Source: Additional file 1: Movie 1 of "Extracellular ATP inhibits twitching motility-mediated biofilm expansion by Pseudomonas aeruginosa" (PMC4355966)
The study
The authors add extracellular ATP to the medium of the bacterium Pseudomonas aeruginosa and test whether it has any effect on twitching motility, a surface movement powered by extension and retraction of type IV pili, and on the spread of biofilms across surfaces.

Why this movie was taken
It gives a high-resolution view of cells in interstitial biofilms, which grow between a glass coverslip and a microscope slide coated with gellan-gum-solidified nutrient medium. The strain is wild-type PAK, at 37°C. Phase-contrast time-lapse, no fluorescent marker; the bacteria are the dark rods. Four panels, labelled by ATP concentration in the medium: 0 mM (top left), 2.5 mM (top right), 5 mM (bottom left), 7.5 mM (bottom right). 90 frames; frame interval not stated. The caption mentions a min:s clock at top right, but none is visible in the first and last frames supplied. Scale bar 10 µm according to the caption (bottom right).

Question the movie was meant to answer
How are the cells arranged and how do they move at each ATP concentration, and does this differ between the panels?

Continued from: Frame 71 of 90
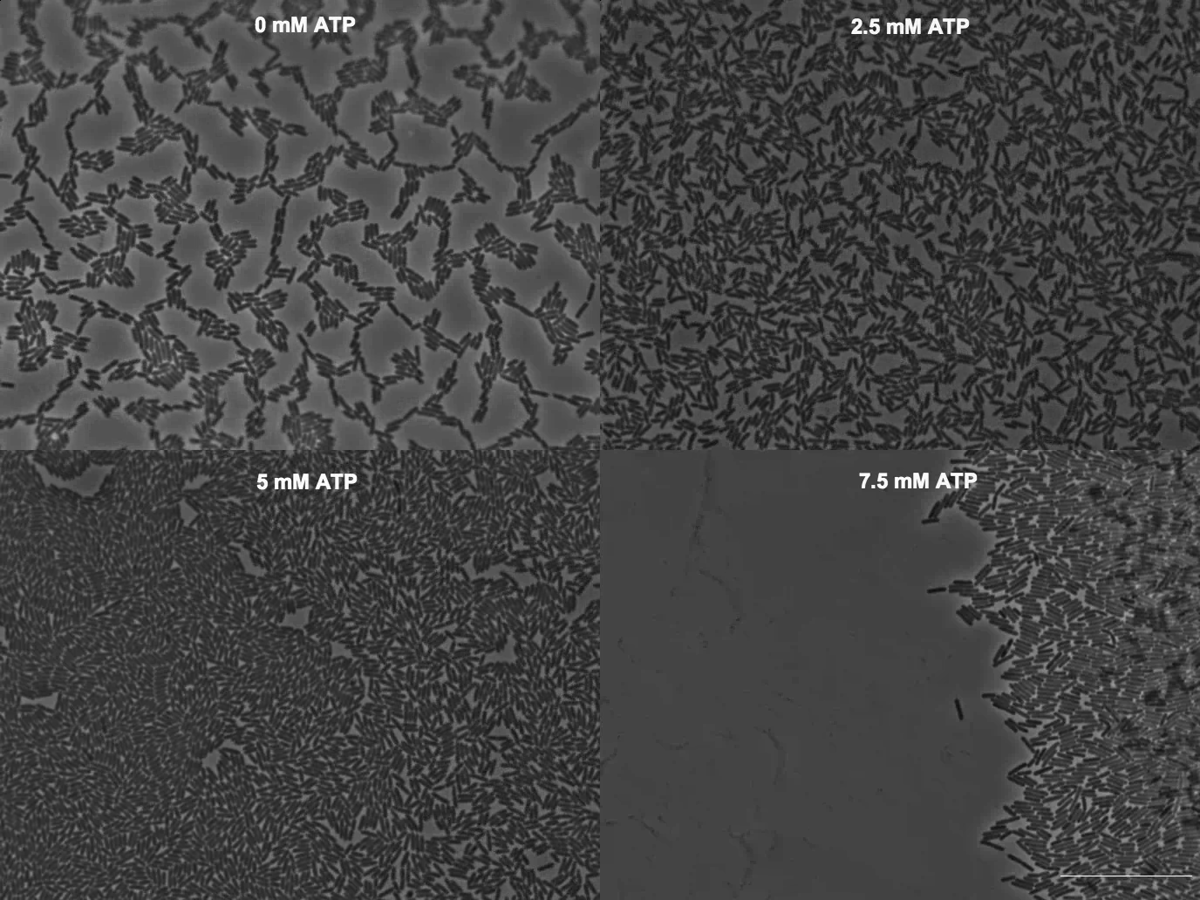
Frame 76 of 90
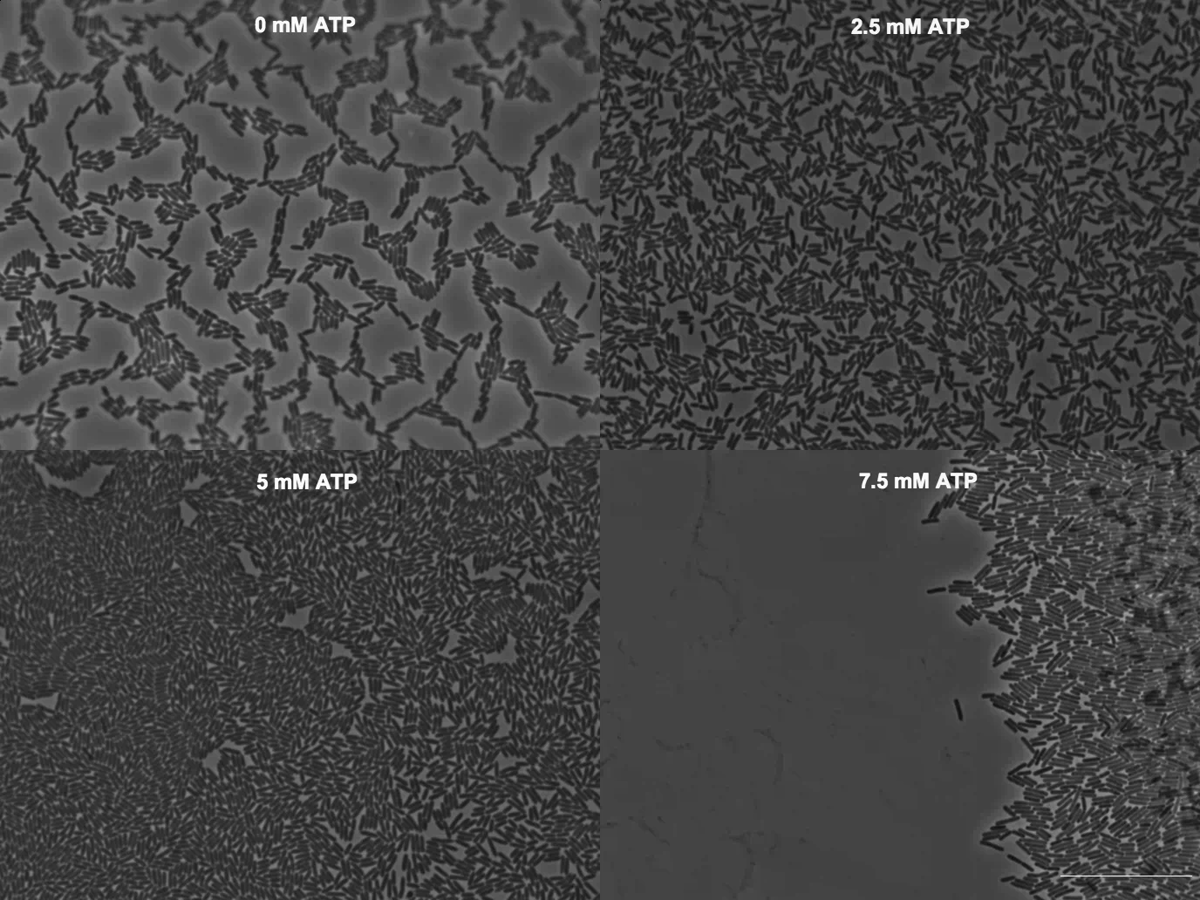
Without ATP, cells again bridge the clearing. Rods from the far group now run in a single file back toward the large pack, close to where the earlier link had stood, and then begin to draw away from it at the pack end. Repeated use of the same route would fit trail-following along a furrow, which guides P. aeruginosa in other interstitial biofilms [PMC5253354], though the nearest neighbours also lie that way. Most other packs keep their shape.

At 2.5 mM, a roughly radial group of rods is clear in the same crowded place while its surroundings regroup and its own members exchange. Elsewhere, rods gather into a narrow column of closely packed neighbours late in the interval, and nearby pockets open or fill. Cells thus accumulate and mix at the same time, without a shared heading, as expected if independent pilus pulls bring them into brief adhesive contact.

At 5 mM, the looser rods keep mixing and open a pocket beside one of the larger gaps, which itself stays empty. At 7.5 mM, the front and lone rod remain fixed, still without visible growth.

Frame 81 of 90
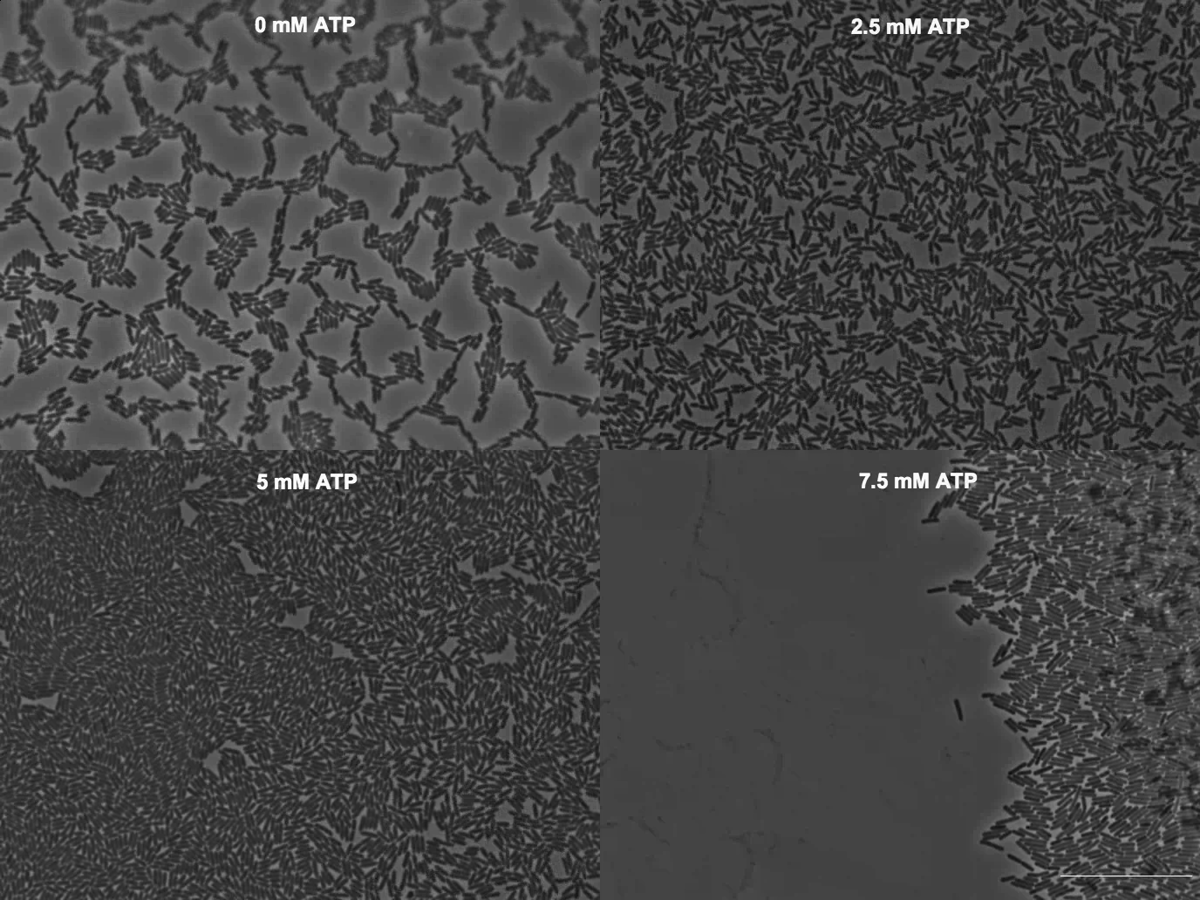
Without ATP, the second bridge across the clearing fails: by the end of the interval its middle has opened, leaving a small cluster near the large pack and the far group on its own. Rods near the large pack redraw their contacts, and a short side chain has shortened as the pack takes a more compact outline. Thin links have now formed and broken twice here while the packs at either end survive, so pack cohesion outlasts chain cohesion.

At 2.5 mM, an open pocket appears beside the radial patch, but the patch itself stays crowded and its rods keep the same mean direction while they exchange. Elsewhere the narrow column of close-packed neighbours has dispersed, while a few other pockets persist, so cells gather and scatter on similar timescales without a shared heading.

At 5 mM, rods in the looser half change neighbours throughout, and the pocket beside the larger gap shrinks. At 7.5 mM, the front and lone rod remain fixed.

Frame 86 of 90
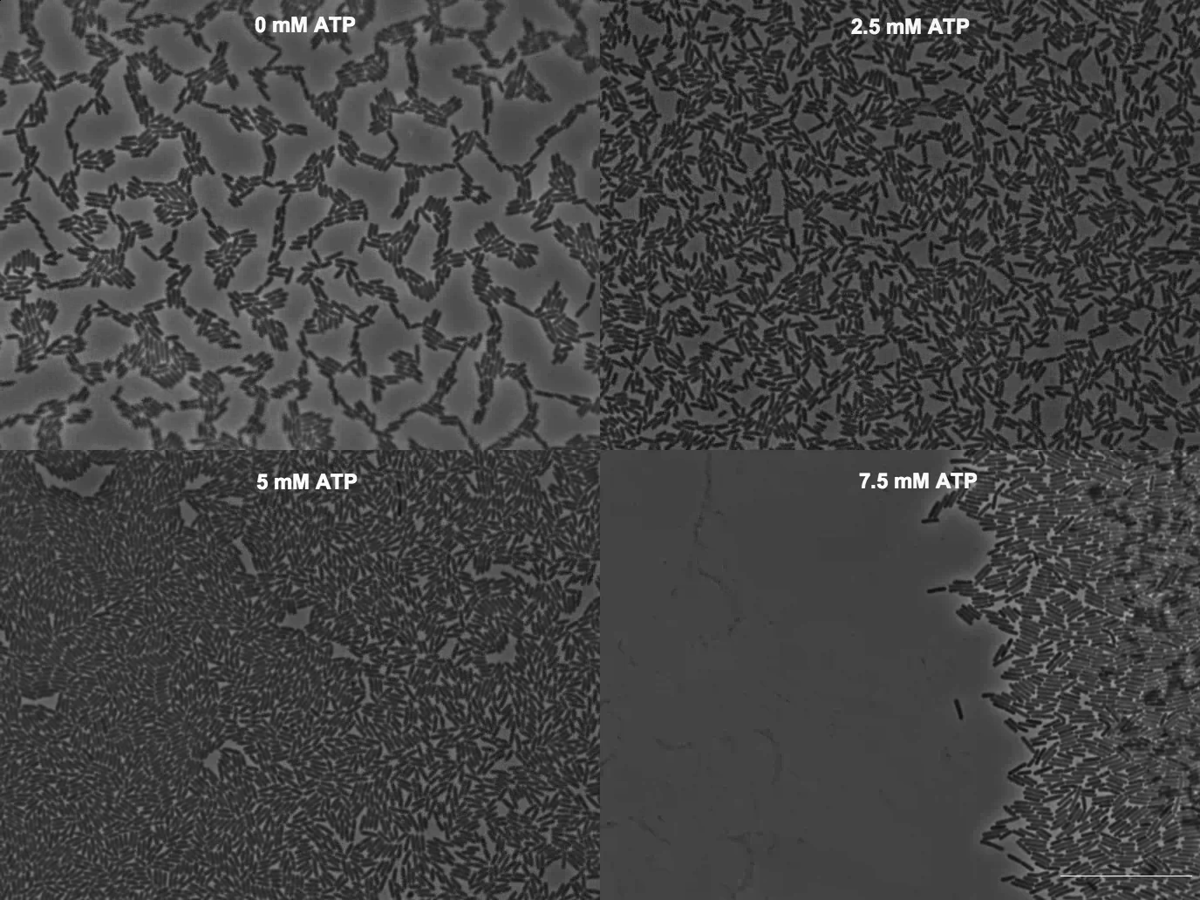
Without ATP, cells again concentrate into packs at the expense of narrow links. On one side of the lattice, rods strung along a branched run have drawn into a broader side-by-side pack, and the link from it to the next group has opened, leaving clearer ground between them. Redistribution along trails, rather than growth, probably accounts for this: the pack gains cells as the links around it thin, and most of the lattice keeps its shape.

At 2.5 mM, rods part midway through the interval to form a long, narrow pocket that then lasts, although its rim keeps shifting. Rods in the crowded patch stay dense but turn together by nearly 30 degrees, so its arrangement can be reset without dispersing. Elsewhere neighbours still change without a shared heading.

At 5 mM, cells partly fill two of the larger gaps in the looser region, and the rods around them still mix about as fast as those at 2.5 mM. The dense part holds its gaps. The 7.5 mM front and lone rod remain fixed. Mobility therefore has no single peak at 2.5 mM, because the 5 mM field contains both mobile and nearly still cells.

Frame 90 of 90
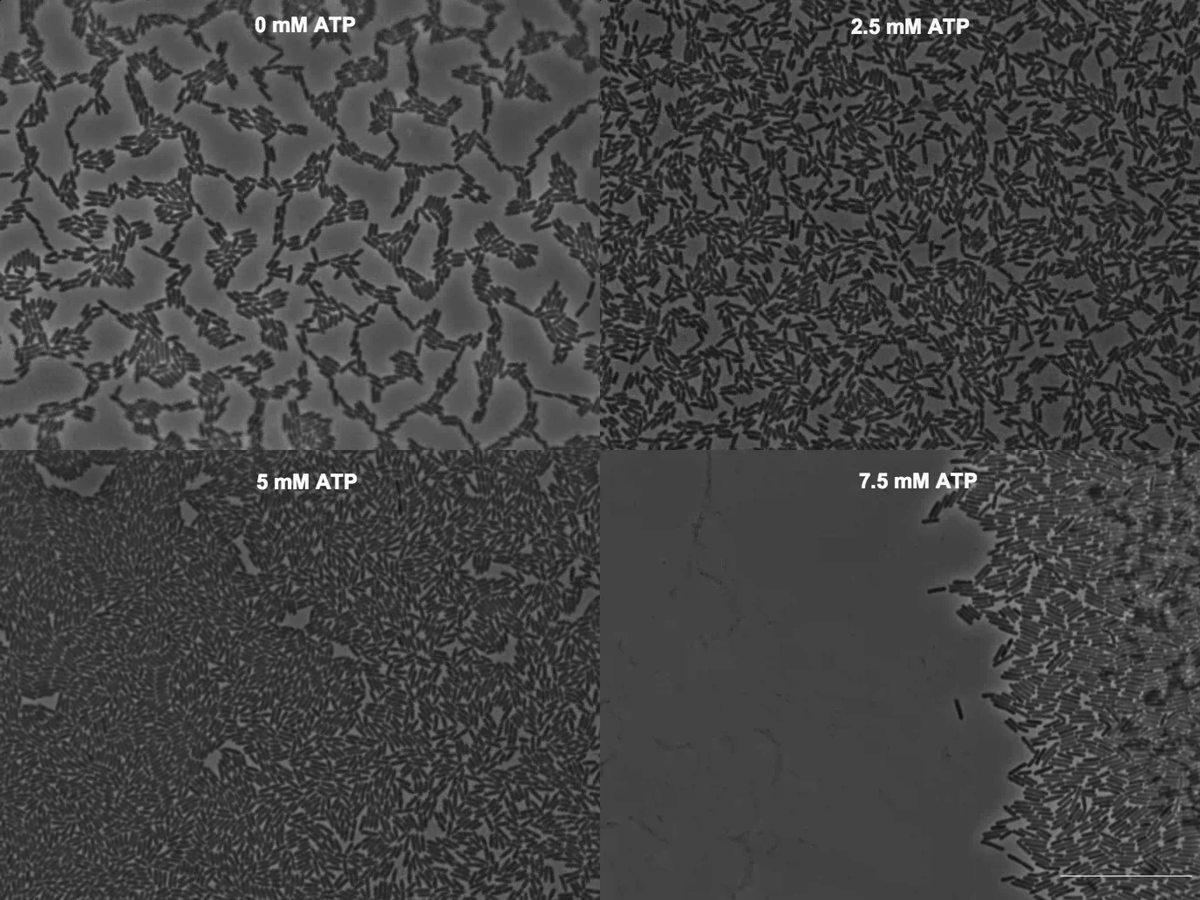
Cells end the movie with the same contrast in mobility. At 2.5 mM, rods keep changing neighbours and heading, and a rounded pocket is now ringed by cells on one side of the population. Another pocket keeps a solitary rod throughout, so pausing and movement still coexist, probably as pilus pulling meets adhesion and crowding.

Without ATP, the lattice and its larger packs hold, with only small shifts at their edges. At 5 mM, the looser rods still mix and narrow one irregular gap, while the dense part keeps its gaps. At 7.5 mM, the front and lone rod have not advanced or visibly grown.

Across the movie, about half the sampled rods at 2.5 mM and in the looser half at 5 mM had left their place after three frames, compared with about 15% without ATP, 2% in the dense 5 mM half and none at 7.5 mM. ATP could alter pilus activity or adhesion, perhaps through signalling or cation chelation, but the split within one 5 mM field shows that local packing or colony position also matters. One field per dose and no pilus mutant cannot separate these.

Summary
Pseudomonas aeruginosa cells spread between glass and gellan medium, probably by twitching: polar type IV pili extend, attach and retract, pulling each rod against the surface and its neighbours while adhesion and crowding resist. Times are frame numbers, since the interval is unknown. Without ATP, cells kept a lattice of chains and side-by-side packs throughout. A small group separated (frame 22) and reconnected (frame 32), and a chain bridged one clearing by about frame 58, broke by 66, reformed by about 73 and broke again by 81. At 2.5 mM, rods changed neighbours and heading from frame 1 to 90 with no common direction; a crowded radial patch kept its place while its members exchanged. At 5 mM, the sheet was graded: its dense half was nearly still, while its looser half mixed about as fast as the 2.5 mM cells, around a few larger gaps that stayed open. At 7.5 mM, the compact front and the lone rod ahead of it never advanced or visibly grew. The changes elsewhere were mainly rearrangement, with little net growth.

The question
The movie answers this partly. Arrangement differs clearly from frame 1: lattice at 0 mM, evenly scattered rods at 2.5 mM, graded near-confluent sheet at 5 mM, compact mass with a ragged edge at 7.5 mM. Movement differs too. After three frames about half the sampled rods had left their place at 2.5 mM and in the looser half at 5 mM, about 15% without ATP, 2% in the dense half at 5 mM, and none at 7.5 mM. Mobility therefore does not follow dose simply, and varies as much within the 5 mM field as between fields. Position is a likely confounder, because lattices normally lie behind leading rafts [PMC5253354] and only the 7.5 mM field shows an edge. The study's second movie compares edges: rafts beside a water disc travel and regroup, while the edge beside an ATP disc keeps its outline for 13 minutes. That supports an ATP effect at the edge, though the local dose is unknown. With one field per dose and no pilus mutant, the cause stays open. Without a frame interval, speeds cannot be given.

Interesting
First, without ATP, narrow end-to-end links break and reform, sometimes along the same route, while most side-by-side packs hold. Lateral contacts may resist pilus pulling better, and furrows may guide new links. I am fairly sure of the pattern, less of the cause. Tracking contact lifetimes in wild type, pilA and pilT mutants, and matrix mutants would test it.

Second, one 5 mM field holds both mobile and nearly still cells, and the still ones are the more tightly packed. Crowding, colony position or uneven local ATP could explain this. I am sure of the contrast, not of its cause. Imaging from edge to interior at each dose, with matched densities, would test it.

Third, some larger 5 mM gaps stay empty beside mobile cells, lined by parallel rods that hold still, and the lone 7.5 mM rod stays still on open ground. Crowding alone may not explain this; weak pilus activity or strong adhesion could. Confidence is low for one rod. Pilus labelling, adding magnesium or calcium to test chelation, and non-hydrolysable ATP would help.

